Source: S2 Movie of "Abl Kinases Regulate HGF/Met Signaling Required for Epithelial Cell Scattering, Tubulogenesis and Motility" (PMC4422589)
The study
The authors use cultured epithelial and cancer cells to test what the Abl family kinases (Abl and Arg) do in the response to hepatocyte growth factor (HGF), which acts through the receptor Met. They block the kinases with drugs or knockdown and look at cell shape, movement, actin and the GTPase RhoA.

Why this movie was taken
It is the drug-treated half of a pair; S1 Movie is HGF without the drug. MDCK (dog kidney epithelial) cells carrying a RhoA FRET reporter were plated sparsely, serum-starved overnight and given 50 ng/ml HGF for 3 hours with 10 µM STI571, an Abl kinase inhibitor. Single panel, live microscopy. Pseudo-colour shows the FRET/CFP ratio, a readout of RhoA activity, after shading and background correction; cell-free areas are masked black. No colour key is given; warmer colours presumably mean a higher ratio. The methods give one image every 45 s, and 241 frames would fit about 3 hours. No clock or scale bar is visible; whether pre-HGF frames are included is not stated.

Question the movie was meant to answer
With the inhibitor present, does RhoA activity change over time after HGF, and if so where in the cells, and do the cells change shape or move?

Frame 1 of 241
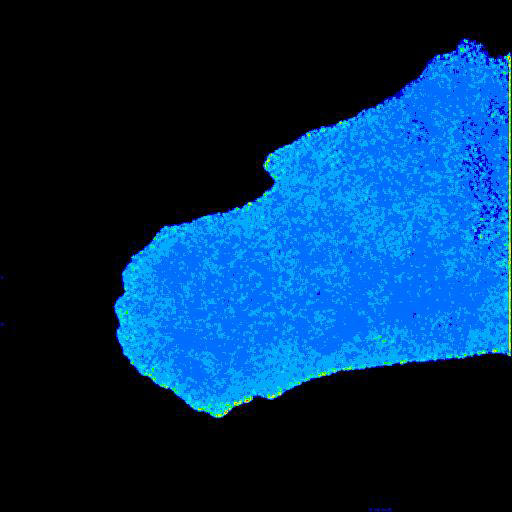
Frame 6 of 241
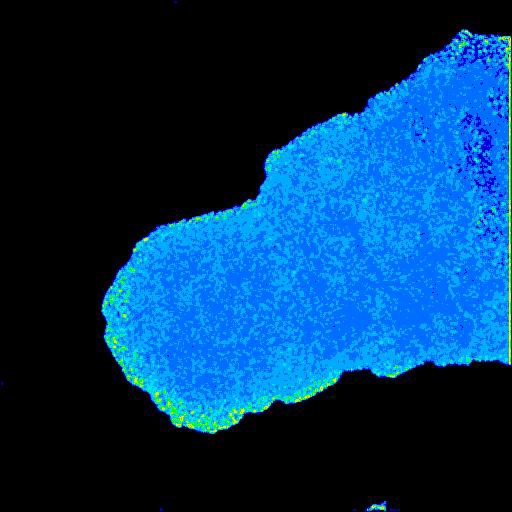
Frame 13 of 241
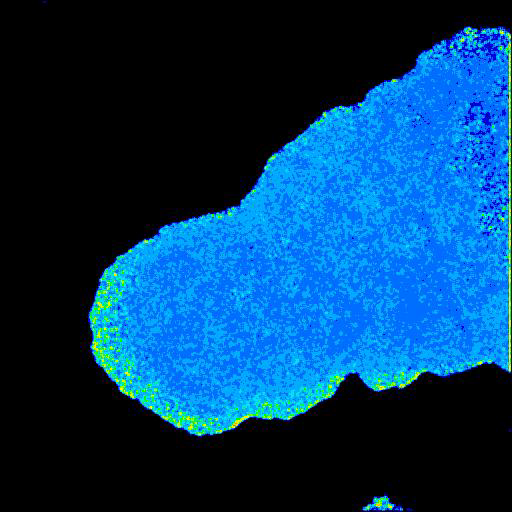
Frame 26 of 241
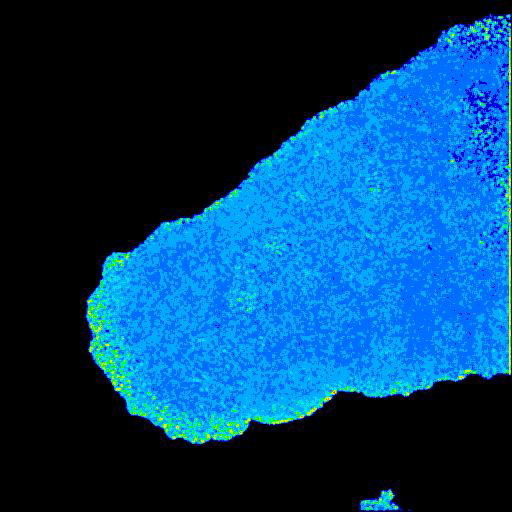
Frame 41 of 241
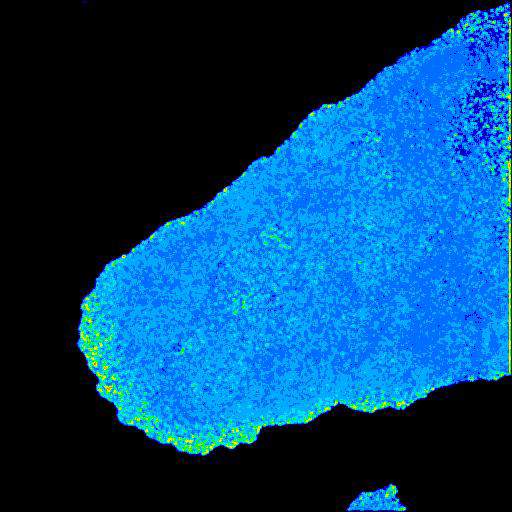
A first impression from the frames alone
The upper flank reopens its notch close to the original site and comes to resemble its starting outline. Seen: the step present in frame 1 is filled by about frame 41. A notch later opens close to the same place (deep at frames 117-138), refills by 172-180 and reopens by 206-220. At frames 206-220 a sharp shoulder also appears near the lobe's original upper shoulder, so this flank resembles frame 1 again. The notes describe cycling but not the return to the old site. Inference: a fixed structure, such as a cell-cell boundary, long-lived adhesions or a matrix footprint, may set where tension wins, with temporary lamella extending over it. Two returns in one field could be coincidence.

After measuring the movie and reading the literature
Colony edge dent shifts, half-fills, then deepens
In one movie of a kidney-cell colony, a dent in the edge fills in, an overlapping but shifted dent opens beside it, half-fills and deepens again; one sharp corner briefly returns to its first position, but the starting outline does not.

What cannot be tested comes first: junctions, adhesions and matrix are not imaged, and there is one notch in one colony, so the cause stays open. One measurement also goes against my reading. In frames 206-222 the sharpest corner of the flank lies a median 3 px from the corner of frames 1-3 (17 of 17 frames within 10 px, where about 9% of the flank qualifies).

The rest of the geometry does not return. The starting notch is a pocket under a protruding tip. As the colony spreads in its first half hour (45 s per frame) the pocket slides down the flank and is gone by about frame 41. Another concavity opens from frames 75-90 at a place that was convex at first. Its bare area overlaps the first by only 0.24-0.27, about 60% of it was cell-covered in frame 1, and it lies on the other side of the old corner. Flank profiles at 138, 206 and 220 are not correlated with frame 1 in place (-0.25 to -0.07) and fit only when displaced 60-68 px. The first reopening's corner is about 21 px away, none of 50 frames within 10 px, and the late match vanishes with coarser smoothing. So the close return is 1 of 2 openings, at one scale. The lobe's shoulder does return to within about 15 px.

The two late openings share the broad dent (overlap 0.79), but it only half-filled at 176-180. They are one dent deepening twice.

Could a cell border carry it? Texture under the notch moved about 26 px left and 14 px down between frames 137 and 209 (22 of 24 tracks passing), while texture to the right moved about 6 px. The sharp corner moved the same way by about 20 px, which is compatible with a cell-borne corner; the broad dent stayed. Published YFP overlays suggest borders met the first notch. A border may therefore carry the late corner, but its match to frame 1 in image coordinates would then be coincidence.

Of 3 other movies, none has a twice-retracting patch this large, though S1 and S3 have smaller ones. With one field per arm, no drug effect can be claimed.

The paper shows the field at 0 and 3 h without comment; the text found discusses RhoA and scattering. Curvature-dependent epithelial edges are known (PMC4510701). I favour ordinary edge dynamics (about 70%), of low interest.

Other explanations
1. Cell-cell border carries the corner (about 18%). For: in Fig 5A borders appear to meet the frame-1 notch; a dark line nears the corner at 185-209; between 128-150 and 206-222 the corner moved about (-18,+10) px, the same direction as the texture beneath it, median (-26,+14), 22 of 24 tracks passing. Against: if it moved with the cells its match to frame 1 in lab coordinates is chance; texture beneath moved only a few px between frames 5 and 137 in usable tracks, so the 138 corner is about 20 px from the first in the cells' frame too. Frame-5 tracking is weak (forward-backward error up to 16 px).
2. Substrate footprint or long-lived adhesions (about 8%). For: fine-scale corner return in lab coordinates; broad dent overlap 0.79 despite sliding cells. Against: first reopening elsewhere; dent never closed between the late openings. Not imaged.
3. Drift or mask artefact (about 4%). Against: texture right of the notch moved median (-6,-2) px, 0 of 16 tracks by 20 px or more; smooth kymograph.
4. Effect of STI571: not testable, one field per arm.

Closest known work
Nearest: PMC4510701 (passages opened): MDCK gap edges, speed and actin organisation depend on local curvature. Same: concave and convex stretches of a free epithelial edge behave differently. Left as new: only a single case of a dent partly refilling and deepening on a free HGF-treated colony edge.
PMC12527913 (passages opened): MDCK concave/convex edges, ER and focal adhesions; no recurrence in the passages read.
PMC4167701 (passages opened): protrusion-retraction cycles near filopodial adhesions in fibroblasts; seconds, single cells.
PMC5379206 (keyword passages opened): HGF on expanding MDCK islands; no notch result found.
PMC3914813, PMC10724141: search abstracts only.

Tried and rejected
Return of the whole outline: rejected. Two independent reopenings: rejected, half refill only. My first draft said the notch stayed put while cells slid beneath it; a check shows this holds for the broad dent only, as the sharp corner moved the same way as the cells, so that claim is withdrawn. Hull-depth apex is unstable, so area, corner and profile were all used and they disagree on the last return. Whole-field phase shifts reflect spreading and were not used as drift. A check overlap block discarded.

